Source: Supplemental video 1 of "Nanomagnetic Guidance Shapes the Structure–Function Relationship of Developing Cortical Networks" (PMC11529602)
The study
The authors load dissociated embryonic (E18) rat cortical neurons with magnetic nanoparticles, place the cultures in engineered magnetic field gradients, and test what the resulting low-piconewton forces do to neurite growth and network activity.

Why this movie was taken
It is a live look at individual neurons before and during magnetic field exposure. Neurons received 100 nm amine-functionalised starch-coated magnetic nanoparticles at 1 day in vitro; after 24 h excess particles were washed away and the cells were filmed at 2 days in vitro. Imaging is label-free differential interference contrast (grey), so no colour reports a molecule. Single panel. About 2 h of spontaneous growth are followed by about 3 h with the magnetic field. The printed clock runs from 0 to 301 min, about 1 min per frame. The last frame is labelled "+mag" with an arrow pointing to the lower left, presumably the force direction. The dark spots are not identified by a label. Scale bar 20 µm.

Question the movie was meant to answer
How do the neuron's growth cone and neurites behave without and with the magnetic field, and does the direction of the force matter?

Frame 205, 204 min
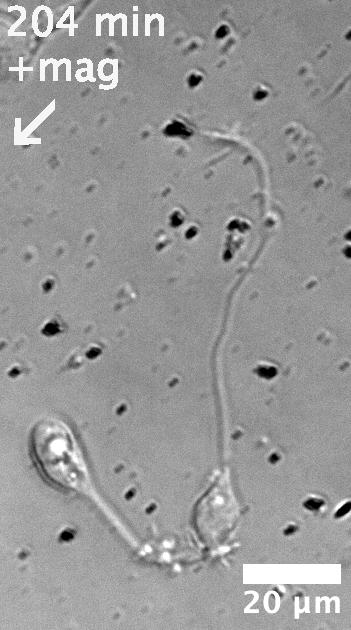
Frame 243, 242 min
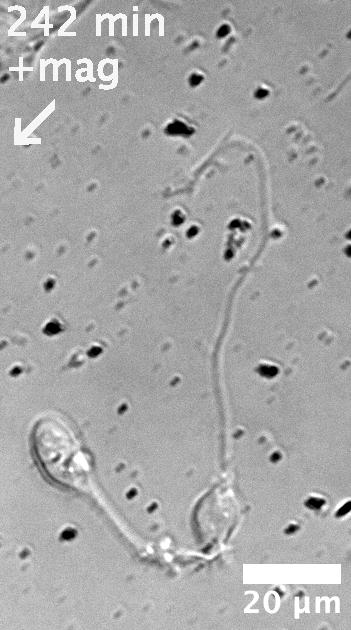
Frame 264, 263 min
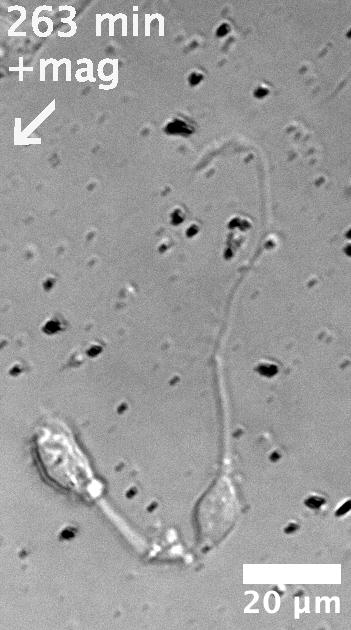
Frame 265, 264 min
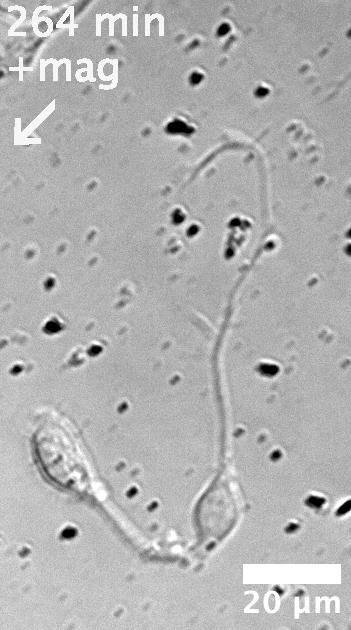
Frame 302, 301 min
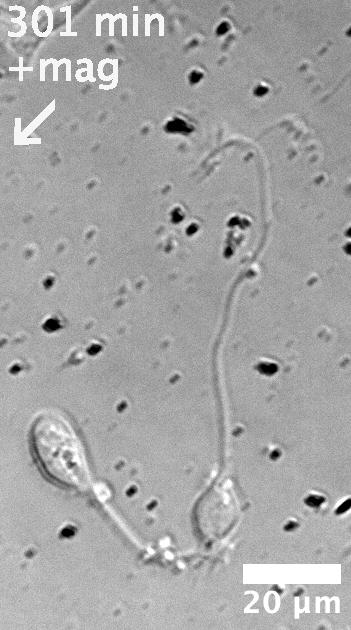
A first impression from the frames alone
A faint thread runs from the bend away from the arrow toward the fibre the axon parted from, so the bend may be a tethered vertex. Seen: a thin line leaves the bend opposite the arm at frames 265, 276, 284 and 302, heading to the round bodies; around frame 276 it appears nearly aligned with the distant thin fibre. Similar faint lines occur on that side at frames 121, 156, 164 and 190. Known: retracting growth cones can leave thin retraction fibres under tension. Inference: the separation at frames 43-50 may have left a tether, or the axon has reconnected. A tether would fix the bend and could explain why the arm repeatedly falls back to that point. This would be a mechanical explanation for the hairpin that does not need the field. Focus shifts limit certainty about continuity.

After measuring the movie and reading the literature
Side thread comes and goes; tether not supported
In one filmed neuron, a thin thread grows from the outer side of the axon's bend towards the spot the axon had earlier left, but it appears in 11 separate bursts and is undetectable for long stretches while the bend holds, so it looks like an ordinary exploratory sprout rather than a leash that makes the bend.

Nothing in this film can measure tension, and nothing labels actin, so both the tether and the wave mechanism are untested causes. What can be tested is whether the thread behaves as a standing tether would. One cell is involved.

The thread is real. Just outside the bend, a ridge score exceeds every blank control in all the post-field frames the first reader named, 156 to 302. But it occurs in 11 separate episodes, 45 of 180 post-field frames, and is undetected at 127-153, 205-228, 238-264 and 288-299. Artificial threads show the limit: a constant strand at about a third of the seen strength would raise the medians of quiet windows above what was measured; a fainter one could hide. The distant fibre stays visible then, so general focus loss does not explain the gaps.

The thread changes like a protrusion. It is short at 265, reaches the beads by 273-276 and curls round them at 300-302. At 276 it points at the fibre, but the gap is not filled. The hairpin stands with arms of about 16-19 µm in three windows with no thread frames. Median bend position differs by 0.25 px or less between 21 thread-on and 73 thread-off frames, although single frames jump by more than 2 px where sprouts disturb the match.

Growth-cone-like swellings run up the shaft, before and during the field, arriving near 23, 70, 157 and 280 and perhaps 203. The one large measured fall of the arm, 16.6 to 7.3 µm, bottoms out as the last arrives, then recovers; it began before arrival. Published actin waves draw growth cones back in this way. That gives an ordinary account of the fall, on one event. Their link to the thread is weak: 2 of 11 episodes start near the two clear arrivals, and significance depends on the window (p 0.011-0.100; up to 0.250 with the partial wave). Their speed could not be confirmed by a second method.

The paper's Fig. 1f shows the thread unmarked at 300 min; Fig. 2 and Fig. S6 do not address it, nor do the passages read. Re-growth along remnants is known. Movie 2 gave no comparable hairpin.

Verdict: a real but intermittent sprout of a known kind. A tether is not supported, though a very faint strand is not excluded. What holds the bend stays open.

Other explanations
(a) Taut tether surviving from frames 43-50 that fixes the bend, about 7%. For: same direction as the former path; a strand under about a third of the seen strength cannot be excluded. Against: 4 long gaps; arching and curling; median shift between thread-on (21) and thread-off (73) frames, 209-302, is only 0.25 px or less (0.05 µm) at shaft, arch and bend. Limits: single frames show shifts above 2 px (shaft 281; arch 264, 282, 285, 291, 298; bend 227, 282, 283, 299), both on and off; sprouts corrupt the match there, so brief pulls are not tested. (b) Re-growth along an invisible remnant or adhesive track, about 15% as main account; compatible with sprouting, untested. (c) Reconnection with the distant fibre at 276, about 3% (gap unfilled). (d) Noise or focus alone, under 3%. (e) Magnetic force making the thread: unlikely, as it points away from the arrow and outer-side protrusions precede the field (about 110-121 by eye). Substrate adhesion, axon stiffness or magnetic force as the holder of the bend were not tested.

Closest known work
Nearest: PMC3705140 (passages opened), NG108-15 cells: retraction fibres, re-growth along remnants, former neurite kept as a branch. Same: renewed growth towards an abandoned path. Differs: other cell type, labelled, no wave or magnet. PMC5741660 (passages opened): actin waves at 2-3 µm/min in 1-2 DIV hippocampal neurons, growth cone retracts 15-20 µm then re-advances, filopodia sprout. Same: shaft swellings, arm fall at arrival. Differs: no bent axon; waves labelled. PMC4805541 (passages opened) and PMC12457675 (passages opened): actin waves with growth and retraction. PMC2845293 (Flynn 2009, waves and branching) could not be opened; title only. Left as new: only the setting, one bent, particle-loaded axon sprouting opposite to the force arrow.

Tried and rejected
Straight-path kymograph missed the curved thread. First ridge detector used a control with a dark object, threshold 0.51, no detections. 99th-percentile threshold picked up bend-edge blur; raised to 0.10. First arm tracker saturated; its arm-thread correlation (-0.16, p = 0.11) is discarded; the replacement has an unreliable floor near 8 µm before about frame 210. Gap score at 123-155 is contaminated and unused. Wave speed: line fit gave 2.2 µm/min for 131-157 and 1.2 for the last wave (inconsistent with the kymograph); a second method, peak tracking, failed (0.41 µm/min, interval -12.6 to 11.3 px/frame, 7 points; too few points for the last wave), so speed is not firm. Withdrawn from my first report: that the axon end at 136-155 lay below the later bend; on re-reading the panels of a check a thin end still reaches about bend height for much of that time. The earlier claim of at most 0.4 px bend shift held only for selected windows and one profile; replaced by a check.

